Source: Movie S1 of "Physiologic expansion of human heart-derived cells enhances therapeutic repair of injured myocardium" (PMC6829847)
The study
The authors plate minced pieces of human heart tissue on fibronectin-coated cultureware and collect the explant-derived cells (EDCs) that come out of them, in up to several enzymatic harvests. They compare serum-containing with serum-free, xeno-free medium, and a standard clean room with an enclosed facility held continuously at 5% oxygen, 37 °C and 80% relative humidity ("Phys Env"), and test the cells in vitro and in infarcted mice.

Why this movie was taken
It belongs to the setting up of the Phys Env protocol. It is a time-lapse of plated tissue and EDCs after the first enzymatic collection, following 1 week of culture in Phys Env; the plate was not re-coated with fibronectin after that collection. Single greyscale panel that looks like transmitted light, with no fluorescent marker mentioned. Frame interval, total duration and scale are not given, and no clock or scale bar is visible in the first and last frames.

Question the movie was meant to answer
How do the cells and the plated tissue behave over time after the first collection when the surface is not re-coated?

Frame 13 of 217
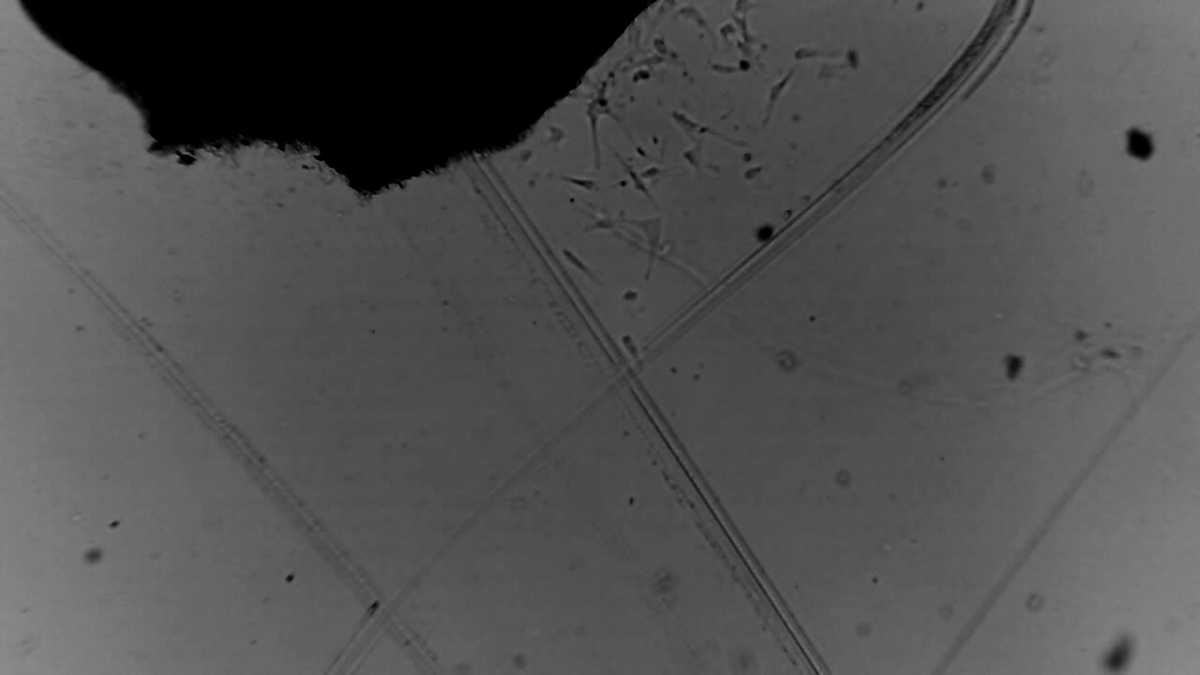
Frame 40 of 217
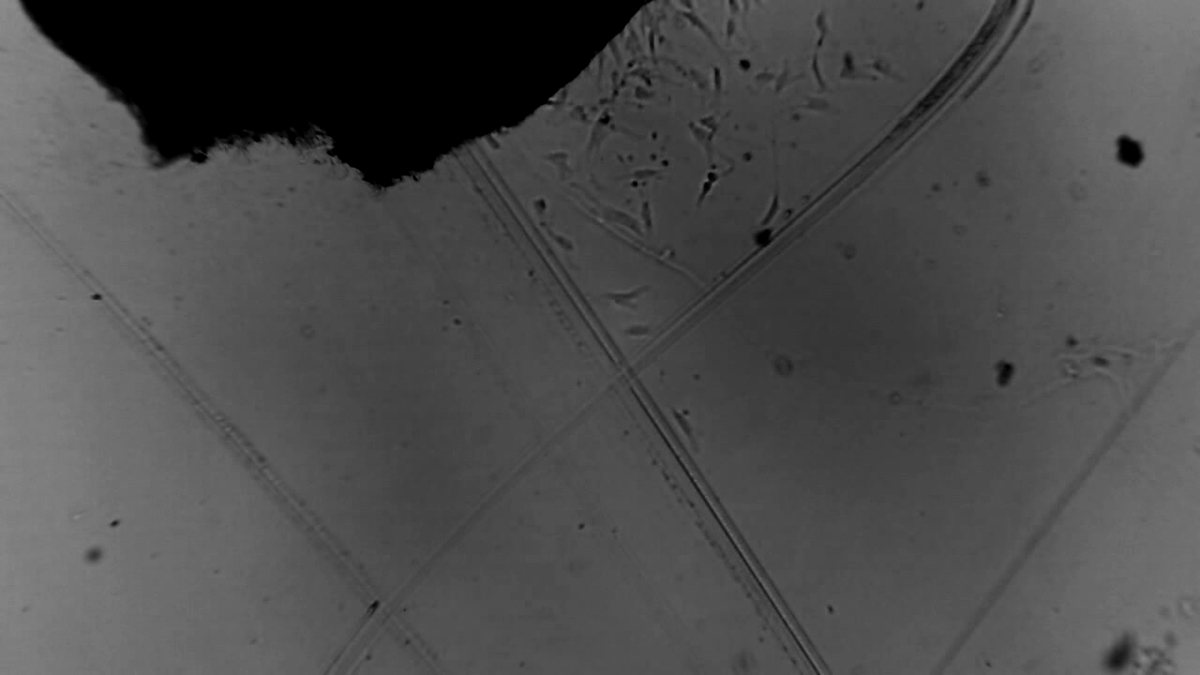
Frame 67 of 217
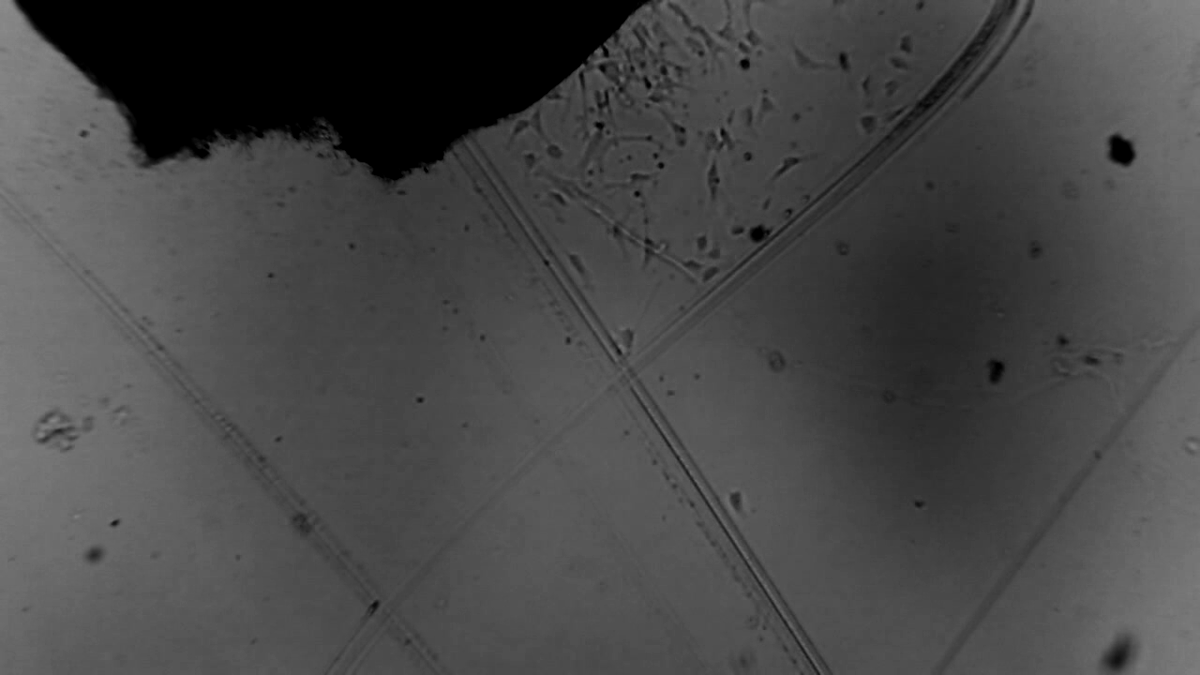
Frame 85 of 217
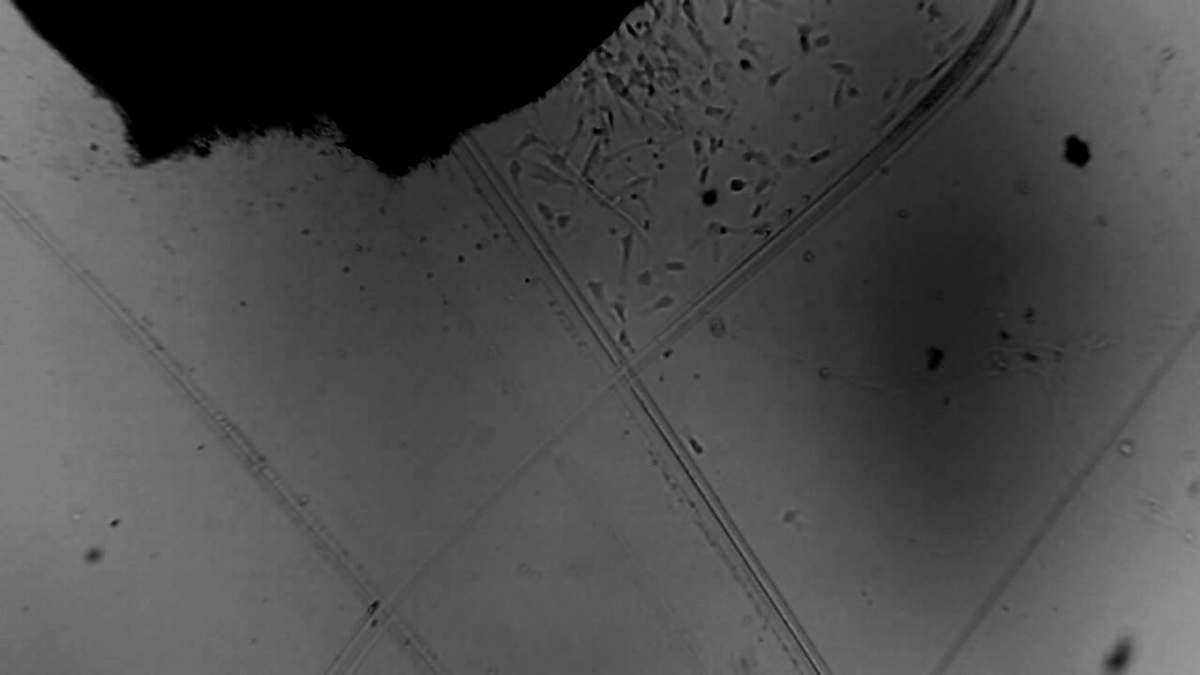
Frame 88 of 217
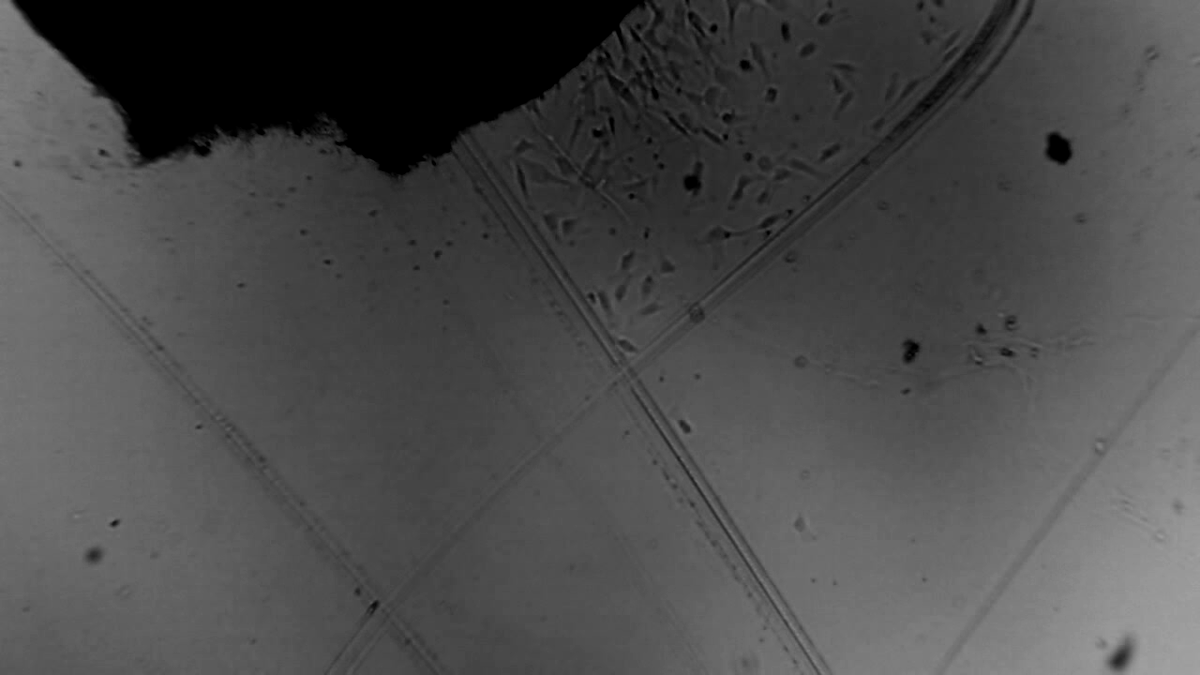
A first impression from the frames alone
The supposedly loose strands and dark bodies may belong to a thin matrix sheet that rests, then is drawn toward the tissue side. Seen: the clump, the fibrous strands with their bodies, the large dark body and the dark body over the flank cells shift together before about frame 13. They hardly move from about frame 13 to 67, then travel steadily toward the tissue side until the end. Neighbouring bodies in the strand group largely keep their spacing, while fixed marks on the plastic stay put, so this is not stage drift. During the resting period a floating cluster crosses the whole field quickly (frames 40-68) without the strands following. Speeds and directions also differ between bodies, as expected of a deforming sheet or of sheared flow. Inference: this weakens my earlier reading of debris simply carried by medium. The bodies may sit in a nearly transparent mesh of fibronectin, collagen or fibrin that is tethered to tissue or cells and reeled in. Established: stromal cells contract and pull fibrous matrix over long distances. A slow convection cell close to the surface remains a real alternative.

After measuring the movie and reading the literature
Loose debris moves together like one sheet
In one movie of human heart tissue in a dish, dark specks and pale fibres outside the cell outgrowth move largely as if joined in one almost invisible sheet that swings round and slides over the living cells; what it is made of, and whether cells pull it or liquid carries it, is untested.

What cannot be settled comes first: no label, focus series, beads or inhibitor exists here, so the material and the force are untested. All positive evidence comes from one movie.

The first reader saw dark bodies and pale fibres beyond the outer groove rest, then travel together toward the explant, and guessed a thin sheet being reeled in. The movement is real. Scratches on the plastic hold still to about 1.5 px after frame 13, while the bodies travel hundreds of pixels. They move fast before frame 13, almost stop and even back up slightly, restart gently near 55-58, and speed up sharply from about 67. With 73 distinct images, timing is good to about three frames.

The form of motion favours one connected body. Between frames 67 and 121, seven bodies named before fitting turn together by 14 degrees; residual falls from 39 px for translation to 6.6 px for rigid motion. Rotation exceeds strain in 6 of 6 windows. Motion predicted from these seven matches 64 of 89 other moving track-windows; 25 do not follow, and none of 5 follow in the window 85-94. Deformation is also real: an affine fit does better (2.5 px), and the sheet shortens by a few percent. Several of the seven are visibly strung together, so the wider sheet rests on fewer independent bodies. I put a coherent raft at about 75% and separate debris in flow at about 20%.

'Reeled in by the tissue' fares less well. The raft mainly swings about an off-screen point, crosses the groove and slides over flank cells without slowing. The visible explant tip moves about (+9, -7) px where a rigidly attached point would move (-105, -169) px. A floating cluster shows leftward flow while the raft rests, so the raft was held or lay at another height. Shortening in all six windows does leave room for pulling, including from off-screen.

In Movie S2 the same test finds no raft in 10 of 10 windows, but cells cover that field. The source text and Figures 1-3 do not mention the raft. The nearest opened paper, PMC4799373, shows fibroblasts towing labelled fibronectin fibres; that cells can move matrix is known. The authors say from this movie that cells lose purchase and re-enter tissue. At least two tracked bodies (flank body, R1) glide over the flank toward the tissue as apparent passengers; I did not test whether this affects that claim. Labelled matrix, DNA stain, beads at known heights and a wider field would decide.

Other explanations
1) Separate debris in slow near-surface flow or convection: about 20%. For: smooth field, leftward flow as in the cluster, real strain, 25 of 89 non-followers. Against: rotation dominates strain in 6 of 6 windows; spacing held for over 200 px of travel; pause and reversal while the cluster streamed by, though that cluster may lie at another height. No beads at known height, so not excluded.
2) Film at the air-liquid surface or lid: about 4%. For: passes grooves and cells unhindered. Against: strands nearly in focus with cells; no focus series.
3) Stage drift, registration or timing artefact: below 1%; scratches fixed, and uneven timing cannot reverse motion.
4) Migrating cells: below 1%; lockstep motion, flank cells fit poorly.
5) Sheet reeled in by cells or tissue: about 35% as the drive, given a sheet. The deciding tests (myosin inhibition, tissue removal, labelled matrix) cannot be run on this movie.

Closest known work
PMC4799373 (nearest; opened in passages): fibroblasts tow and extend labelled fibronectin fibres into a wound gap, with contractile tissue deformation. Same: cells can move fibrous matrix. Different: there labelled, in a collagen microtissue, with cells on the fibres; here unlabelled material, mainly rotating, drive unknown.
PMC6829847 (source, opened): cell re-entry and traction on tissue; no cell-free raft mentioned.
Abstracts only: PMC13274700 (detached fibroblast sheets contract); PMC4859842 and PMC5983614 (sheets detach with matrix); PMC9280074 (force transmission in fibre networks, model).
Left as new: only the measured raft-like motion in a heart explant culture, in one movie.

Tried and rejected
Least squares without outlier rejection gave contaminated windows, so RANSAC was used; as that favours rigid-looking objects, it was checked with an unselected 7-body fit and held-out tracks, which narrowed 'almost no strain' to 'rotation dominates strain'. RANSAC windows 4-13 (6 of 21 unrelated points), and shuffle control 175-184, not used. R1, R2 and flank-body tracks after about 142 jump to other objects. Dots below the tissue also drift; not tested against the raft. Searches on convection, released strands and matrix delamination gave nothing close.

